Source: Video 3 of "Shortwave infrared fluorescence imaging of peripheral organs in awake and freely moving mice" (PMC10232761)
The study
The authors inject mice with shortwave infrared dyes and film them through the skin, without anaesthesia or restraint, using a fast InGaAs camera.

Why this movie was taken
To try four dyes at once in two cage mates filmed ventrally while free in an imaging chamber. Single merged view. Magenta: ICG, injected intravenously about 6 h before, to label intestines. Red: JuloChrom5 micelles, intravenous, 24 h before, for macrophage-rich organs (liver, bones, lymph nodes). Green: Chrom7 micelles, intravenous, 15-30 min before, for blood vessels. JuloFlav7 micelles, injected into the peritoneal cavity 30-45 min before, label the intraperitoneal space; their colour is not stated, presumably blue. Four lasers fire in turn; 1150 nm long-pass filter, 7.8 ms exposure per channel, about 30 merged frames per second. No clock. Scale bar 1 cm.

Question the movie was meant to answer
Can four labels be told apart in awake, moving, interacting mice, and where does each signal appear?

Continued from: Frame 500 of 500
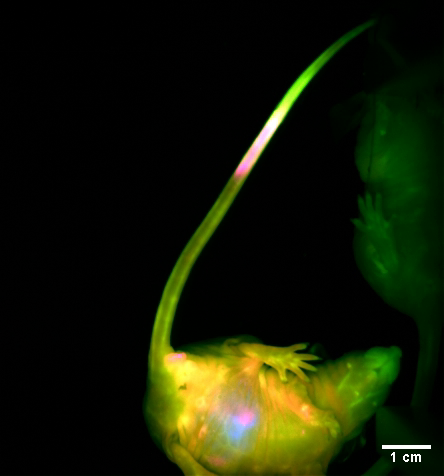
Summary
Four injected labels report different body compartments in two awake mice. Hepatocytes are known to pass ICG into bile and gut; macrophages should hold day-old JuloChrom5 micelles, while recent Chrom7 micelles circulate and presumed JuloFlav7 occupies peritoneal fluid. Over about 17 s the labels mostly kept their anatomical places, while muscles changed which tissues faced the camera.

Until about 13 s the mice stayed in close contact. The outstretched mouse probably sniffed its companion (1–3.5 s), swept and replanted a forelimb (3.5–5 s), and made two neck reaches over a braced body (about 6 and 9.5 s), separated by a pause in which the label pattern barely changed. A third, stepwise reach (12.4–13 s) ran into a stepping turn. The companion walked past (13.5–14.5 s), its signals fading in weak edge light. The first mouse finished turning and reached toward the companion's hindquarters (15–17 s). Belly patterns changed within fractions of a second, fitting posture, masking and perhaps breathing rather than dye transport.

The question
Partly. Gut and peritoneal labels separate best in the companion, as adjacent ICG and presumed JuloFlav7 patches (frames 170, 285 and 414), and in the outstretched mouse once its trunk bends (453, 500). Elsewhere its bright belly overlap hides the boundary. Chrom7 marks throat, armpit and thigh vessels (1, 414) over diffuse body signal. JuloChrom5 concentrates at the neck base and wrists (170, 285), fitting macrophage-rich tissue, but nodes, salivary glands and marrow cannot be told apart and the liver is not outlined. Sequential exposures split labels during fast movement (107, 398). Near one edge of the field the JuloChrom5-to-Chrom7 ratio falls from about 1 to 0.1 and the other labels vanish too (440, 500). Assigning JuloFlav7 remains an assumption.

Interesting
First, an ICG spot marks the outstretched mouse's anus whenever that region is well lit, from the start (frames 1–11) to the end (440–500). ICG may reach faeces within six hours. Confidence is moderate; urine or surface contamination are alternatives. A separate ICG-like speck comes and goes with the companion's forepaw (403–424), and in Video S4 such a speck rides on a mouse's forepaw through several steps. It is therefore probably dye stuck to a paw, not a dropping on the floor. Imaging washed animals, collected pellets and excised bowel over time would test both.

Second, ICG and Chrom7 overlap in one tail segment (462–500; ICG glimpsed at 400), and Video S4 shows a similar tail, although ICG clears quickly from mouse blood (PMC11676035). Leakage at the injection site could form a depot that slowly releases dye and distorts timing. Confidence is fairly high for residue, low for slow release. Tail imaging before and after injection, with blood sampling, would test it.

Third, one belly region of the outstretched mouse is bright in all channels (414), unlike its companion's. It could be stacked organs, JuloFlav7 injected into bowel, or spectral bleed-through, and the display is largely saturated there. Confidence in any one is low. Single-dye controls, unmerged and unsaturated channels, and dissection would distinguish them.

